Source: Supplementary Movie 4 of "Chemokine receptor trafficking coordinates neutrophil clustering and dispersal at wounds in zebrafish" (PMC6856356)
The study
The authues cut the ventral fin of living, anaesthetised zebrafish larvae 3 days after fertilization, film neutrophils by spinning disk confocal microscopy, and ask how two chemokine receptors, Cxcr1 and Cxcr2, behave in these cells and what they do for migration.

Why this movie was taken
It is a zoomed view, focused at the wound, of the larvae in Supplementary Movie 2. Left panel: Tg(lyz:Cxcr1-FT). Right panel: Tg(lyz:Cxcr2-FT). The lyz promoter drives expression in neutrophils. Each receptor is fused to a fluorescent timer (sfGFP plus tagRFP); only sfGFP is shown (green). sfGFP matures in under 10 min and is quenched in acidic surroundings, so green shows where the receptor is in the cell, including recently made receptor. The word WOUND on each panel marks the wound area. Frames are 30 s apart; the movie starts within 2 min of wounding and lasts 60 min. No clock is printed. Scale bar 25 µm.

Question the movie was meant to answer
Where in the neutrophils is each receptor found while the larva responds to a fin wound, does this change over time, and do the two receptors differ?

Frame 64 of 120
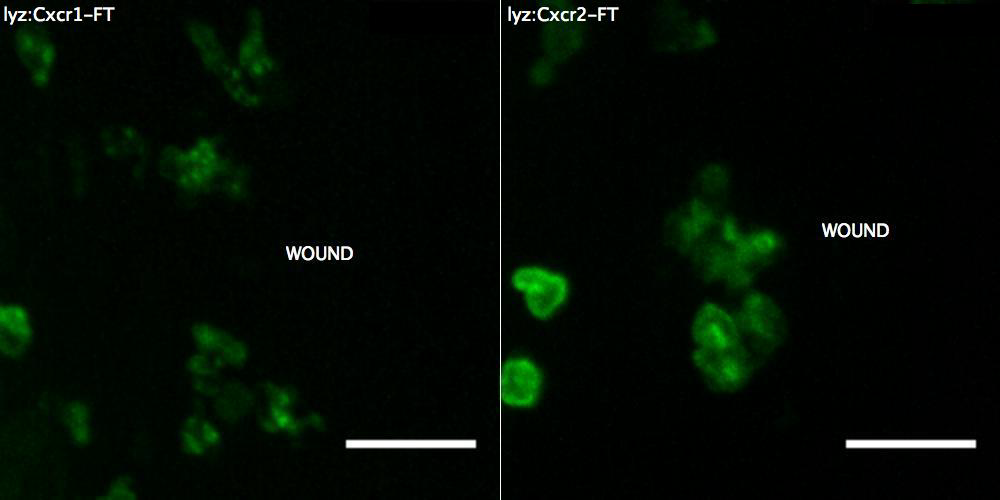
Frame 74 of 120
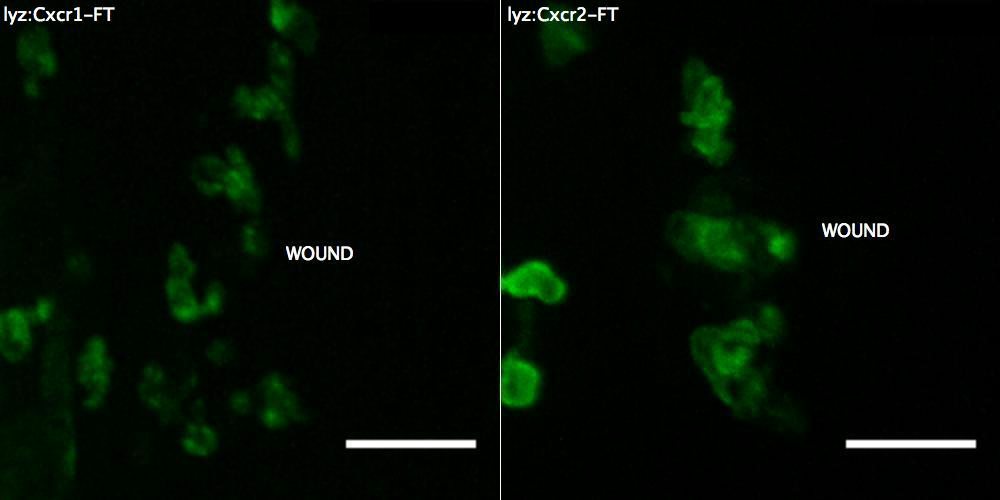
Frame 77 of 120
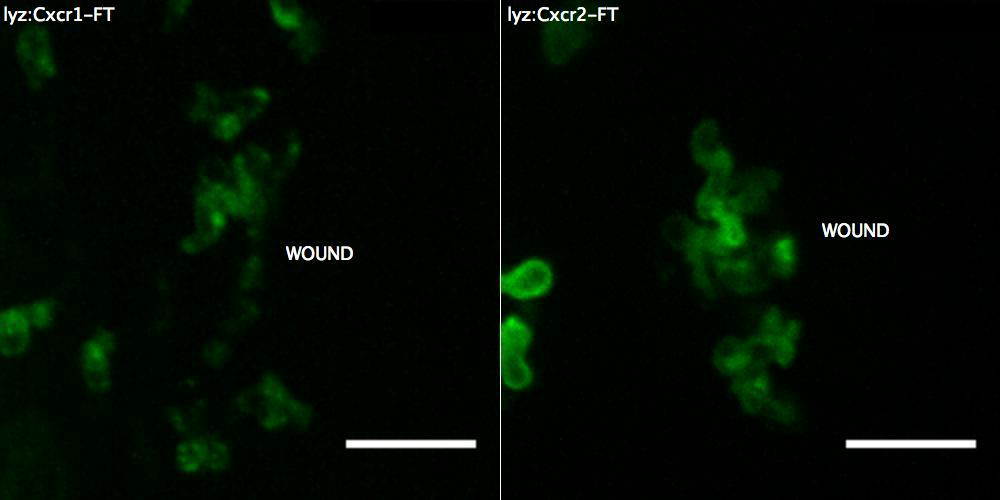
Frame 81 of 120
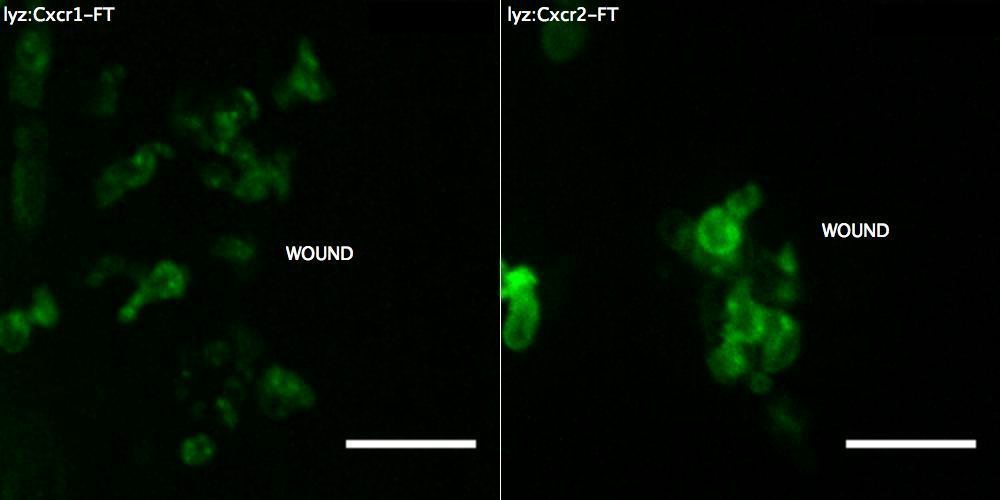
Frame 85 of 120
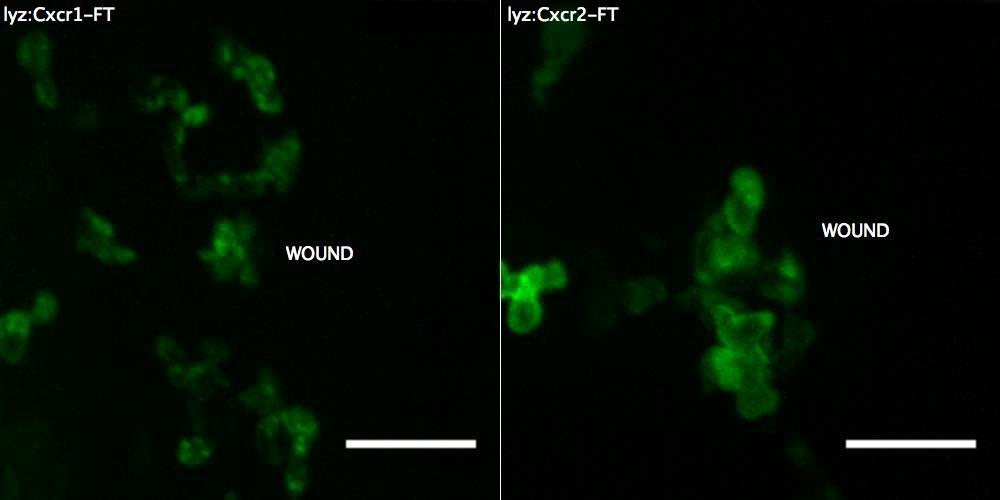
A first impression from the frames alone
A small round Cxcr1 cell with a dotted ring stays parked while its neighbours crawl past. In the sampled frames a compact round cell, about 6-7 µm across by eye against the scale bar, stays within roughly 5 µm of one place from frame 62 to about 113 (some 25 minutes). Neighbouring Cxcr1 neutrophils move tens of µm. It keeps a ring of dots (frames 62-85, 95-104, 111-113). The notes mention it in passing but not its long arrest. Identity is uncertain around frames 86-95 and 104-107, when other cells overlap it. A rounded, arrested cell could be a neutrophil that has stopped after strong exposure, a dying cell, a fragment, or one held by an unlabelled macrophage. It also gives a nearly shape-constant cell, so its dots cannot come from stretching. The explanations are inference.

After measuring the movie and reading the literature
A shrinking round Cxcr1 body parked at wound
In one zebrafish larva, one small round object carrying the receptor Cxcr1 stayed within about 3.5 micrometres for 28 minutes at a fin wound and became smaller, while other neutrophils crawled past; what it is was not tested, but rounded and dying neutrophils at such wounds are already known.

What cannot be tested comes first: these movies have no death, nuclear or macrophage marker and only projected images, so what the object is remains an inference from one case in one larva.

The first reader saw, in sampled frames, a small round Cxcr1 cell that stayed put. It is real. It can be followed frame by frame from 62 to 118 apart from overlaps and stays within about 3.3 µm of one point. An unguided detector of compact round objects placed 31 of 47 detections in the Cxcr1 panel at this site and at most 3 at any other. Crossing neutrophils hide it at frames 90-94 and partly at 102-108 and 112-115; each time a body of similar size reappears within 2-3 µm, so identity is strongly inferred but not proven.

Two details correct the description. The body gets smaller: from frame 64 on, diameter goes from 7.8 to 6.2 µm and area, by a brightness-scaled threshold, from 41 to about 30 µm2, though unevenly (38 at frame 88). Size before frame 64 is not reliable. And the dotted ring does not persist unchanged: its dark centre is mostly lost, its contrast drops by frames 116-118, and dot positions decorrelate in about 3 min. That may be vesicle traffic, rotation or motion in z.

Looking back, the body separates from a touching group of smooth rounded cells at frames 48-60. In the two-colour Movie 2 of the same larva its red-to-green ratio is close to that of nearby cells.

Other larvae offer partial parallels. Movie 7, with LTB4 added, has a 6.6-7.0 µm capped sphere that drifts 7.8 µm in 59 min while neutrophils visit; it dims but does not shrink. Movie 9 has a smaller round remnant. Both were picked by eye, one per movie; neither shows a shrinking dotted ring.

The best account is a neutrophil that rounded, stopped and is condensing, perhaps dying (about 0.45). Poplimont and colleagues describe dying neutrophils in zebrafish fin wounds at 20-60 min, typically leaving the cluster. Isles and colleagues, the nearest paper, describe rounded non-motile pioneers that are not apoptotic; no growing swarm surrounds this body. A large fragment is a serious rival. An acidic macrophage phagosome is less likely because acid-sensitive sfGFP stays visible.

The source passages and figures opened (Figs 1 and 2, Supplementary Fig. 1) report punctate Cxcr1 at wounds but not this body. It is a sound observation of a familiar kind, of low interest.

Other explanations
1. Large cell fragment (0.27). For: 6.2 µm is small; it arises in a crowded group; in Movie 9 a smaller round remnant remains after a neutrophil moves off, fixed for about 45 min (1 case, by eye). Against: no shedding event is seen here; early size may be larger, but that measure is unreliable.
2. Living arrested neutrophil, including pioneer type (0.17). For: rounded, non-motile, non-apoptotic pioneers are described (PMC8298094); changing dots; retained label. Against: it gets smaller, and no growing swarm surrounds it; visitors come and leave.
3. Corpse held in an unlabelled macrophage (0.08). For: small, fixed. Against: sfGFP is quenched by acid, yet green persists. Not excluded.
4. Successive cells at one site or tracking artefact (0.03). Against: continuous frames 62-89, and 31 of 47 round-object detections at this site.
Sub-claim 'dots cannot come from stretching': holds in so far as the body is near-circular (eccentricity mostly 0.25-0.58) while dotted. It is not quite shape-constant, and the dots are not shown to be endosomes.

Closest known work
PMC8298094 (opened, passages), nearest: zebrafish pioneer neutrophils stop, round up and are non-motile, PI- and caspase-negative, before a swarm forms; balloon-like fragments lose fluorescence. Same: rounded, non-motile neutrophil at a fin wound. Differs: tail fin, no Cxcr1 reporter, a swarm follows.
PMC7372224 (opened, passages): dying neutrophils in wounded fins, 20-60 min, usually leave the cluster. Same: tissue and time window. Differs: death shown by GCaMP loss and PI.
PMC6856356 (source, opened): same punctate Cxcr1 at wounds; no parked round cell in passages read.
Left as new: only that one such parked round body carries changing Cxcr1 dots while getting smaller (n = 1).

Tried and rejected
First registration to Movie 2 locked on to the printed scale bar, discarded; after masking, frames 1, 60, 98 and 110 agreed, frame 20 did not, and crops matched by eye. First script failed on an import.
Older or newer receptor pool in the body: no difference, R/G 0.56 versus 0.61.
Early shrinkage (frames 56-63): not usable, 6.6-7.0 then 8.2-9.4 µm.
Second dim round object above it (near x 216, y 352): steady in frames 72-87, later tracking unreliable (excursion 6 µm), not claimed.
Neighbouring dim disc fading from about 50 to 15 in frames 57-66: lysis or focus loss, cannot separate.
Neighbour steps by nearest-neighbour linking: median 1.3, IQR 0.16-4.2 µm per 30 s; cells merge, and a quarter of steps are as small as this body's, so step size alone does not set it apart.
Traffic versus rotation: a check cannot distinguish them.

